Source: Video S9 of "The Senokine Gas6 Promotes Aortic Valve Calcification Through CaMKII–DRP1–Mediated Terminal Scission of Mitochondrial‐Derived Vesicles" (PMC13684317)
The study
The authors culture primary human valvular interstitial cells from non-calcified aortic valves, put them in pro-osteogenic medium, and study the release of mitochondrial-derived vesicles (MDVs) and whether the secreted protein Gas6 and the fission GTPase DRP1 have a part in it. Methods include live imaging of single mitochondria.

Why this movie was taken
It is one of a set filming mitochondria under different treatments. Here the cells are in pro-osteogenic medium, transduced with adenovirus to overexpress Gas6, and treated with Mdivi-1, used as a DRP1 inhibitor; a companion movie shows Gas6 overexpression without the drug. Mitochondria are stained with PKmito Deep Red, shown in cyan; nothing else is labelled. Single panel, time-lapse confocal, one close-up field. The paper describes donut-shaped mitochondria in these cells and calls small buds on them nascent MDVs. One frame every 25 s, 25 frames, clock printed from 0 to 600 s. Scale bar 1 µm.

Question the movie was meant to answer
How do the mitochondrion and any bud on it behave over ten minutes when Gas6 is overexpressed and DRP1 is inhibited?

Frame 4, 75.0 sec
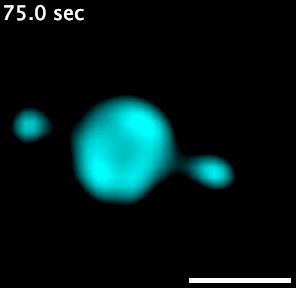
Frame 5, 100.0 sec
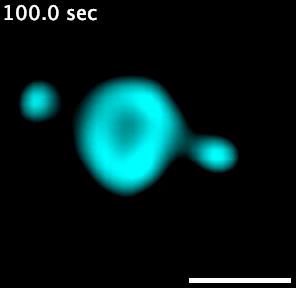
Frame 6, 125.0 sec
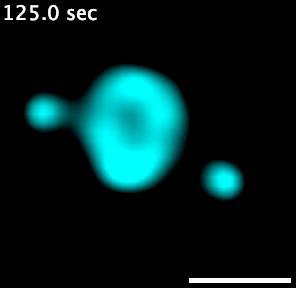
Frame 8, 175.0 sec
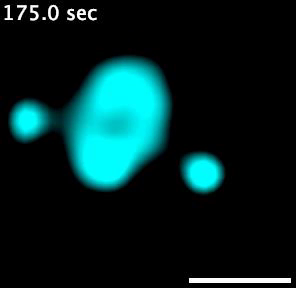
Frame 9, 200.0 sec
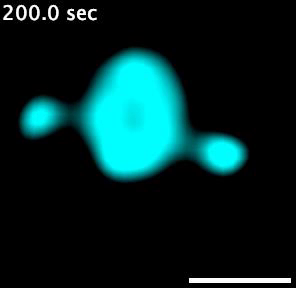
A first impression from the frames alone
The second body's link breaks to a dark gap and returns several times while both ends stay intact. The frames show visible links at 75-100, 200-275, 325 and 450 s (very faint at 475 s). Dark gaps, up to about 0.5 µm wide, separate them at 125-175, 300 and 350-425 s. The body neither merges for good nor leaves until 500 s. Distance alone does not set visibility, since the narrow gap at 175 s is dark. Established: PKmito reports inner membrane, inner-compartment constriction in other cells can precede outer-membrane division, and DRP1 acts on the outer membrane. Inference: a dark gap may be a stretch where inner membrane has divided or withdrawn inside a continuous, unstained outer-membrane sleeve or nanotunnel, and refilling would restore the bridge. Without final outer-membrane scission, such a body would look released while still tethered. True release with re-fusion remains possible. The reading matters because a dark gap in an inner-membrane dye would then be a poor measure of MDV release.

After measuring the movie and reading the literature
A mitochondrial bud that detaches and reattaches
In one movie, a small stained body beside a ring-shaped mitochondrion lost and regained its visible link several times in ten minutes, showing the link only when the two were close, and one dye cannot tell whether it was released, re-fused or stayed tethered.

The tests that would settle mechanism (an outer-membrane label, matrix exchange, second-scale sampling, unclipped z-stacks) are not in the material, and Figure 5I could not be opened. What follows concerns one body on one donut.

The movie was taken to show that buds stay tethered when DRP1 is inhibited. The left bud mostly does. The body on the other flank behaves as the first reader described: over 19 frames its link is visible in 9 and dark in 10, returning four times (75, 200, 325, 450 s) across gaps up to 0.46 um. The left bud also goes dark once, at 75-100 s.

The reader's central argument does not hold for this link. All 9 linked frames have the body centre within 0.40 um of the donut edge and all 10 dark frames have it at 0.48 um or more; the supposed exception at 175 s fits. The rule is not general: the left bud is dark at 0.45 um twice yet faintly linked in 8 frames at 0.43-0.50 um. Rigid overlap of blurred edges is too weak to make the 7 unmerged bridges, so extra stained material usually lies between them.

What happens in the dark is open. Background is clipped to zero and only one inner-membrane dye is present. I lean to a separate body repeatedly contacting or briefly fusing (about 40%): motion uncorrelated with the donut (-0.05, against 0.53 for the left bud), rounded ends, and a shifting link angle. Against this, it stays close for 450 s (20 of 20,000 free walks do) and link brightness falls smoothly with distance, as a stretching neck would. A stained neck below the display floor (about 30%) and the reader's unstained outer-membrane sleeve (about 20%) survive.

Single gap-and-return events occur in 2 of 3 comparable movies: siGas6 at 400 s and the control shown as release, separate at 75-100 s and attached at 125 s (identity inferred). The third gives only a weak hint, and none cycles repeatedly. So a single gap-and-return is not confined to Mdivi-1; repeated cycling was seen only here.

The paper reports tethering, and counts vesicles 'observed to separate ... in consecutive time-lapse frames' with no stated reattachment rule. Read literally, this body could be counted as released up to three times; how the authors scored it is unknown. Nearest known work is rapid paired fission and fusion (PMC3359327), with reversible DRP1-independent inner constriction (PMC5472732). This is a new instance of a known kind, useful as a caution about scoring release from one dye.

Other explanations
1) Continuous stained neck, stretched or out of focus, below the clipped floor (about 30%). For: link brightness falls smoothly with distance on both flanks (rho -0.91, -0.88); the left bud stays faintly linked in 8 frames at 0.43-0.50 um; clipped background; no raw z-stack for S9. Against: gaps to 0.46 um with rounded ends and shifting link angle. In S7 the siCtrl gap at 75-100 s is open in the 3-D surface (threshold unknown, a different cell).
2) First reader's dye-free outer-membrane sleeve (about 20%). For: confinement; reversible inner-compartment constriction, raised by Drp1 suppression, is published (PMC5472732), as are matrix-free outer-membrane tubules (PMC10998583); the left bud's non-exclusive distances leave some room for it. Against: for the right body the distance argument fails; no outer-membrane signal was imaged. Not testable here.
3) Different bodies taken for one, or overlap in projection (about 10%). Against: similar size, the 250-275 s merges, the blur test. For: 25 s gaps, lower-edge spots.
Bleaching or repeated frames do not explain it.

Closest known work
Nearest: PMC3359327 (opened): fission then fusion, and the reverse, within 15-60 s in HeLa and MEF mitochondria, fission-then-fusion being most frequent in HeLa. Same: reversible separation. Differs: whole networks, no donuts, MDVs or inhibitor. Left as new: one body cycling 3-4 times beside a donut under Gas6 overexpression and Mdivi-1, and its bearing on counting MDV release. PMC13684317 (source, opened): same movie; tethering reported, break-and-return not found. PMC5472732 (opened): repetitive, reversible inner-compartment constriction with little outer-membrane change, increased by DN-Drp1 and Drp1 knockdown, present in Drp1-knockout MEFs; along elongated mitochondria, not wide gaps to a mobile bud. PMC10998583 (opened): tubules that disconnect or retract, some matrix-free; no repeated gap-and-return in passages read. PMC6620241 (abstract only): Mdivi-1 may not inhibit fission and can inhibit complex I.

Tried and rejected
Rejected: rigid blur overlap as the whole cause; distance-independent visibility for the right body; uniqueness to the second body or to Mdivi-1; bleaching or repeated frames. Failed or not relied on: first S6 bud finder missed most frames, replaced; donut-to-left-bud separation 95 px linked vs 85 px dark (p=0.0003) and weak opposition of left and right links (rho -0.46, p=0.048), both open to bias from the bridge in the donut mask; S7 could not test the S6 gap at 400 s because it reaches about 250 s in the frames viewed. Not possible: outer-membrane, matrix-exchange, fast-interval and DRP1-knockdown tests; Fig 5I.

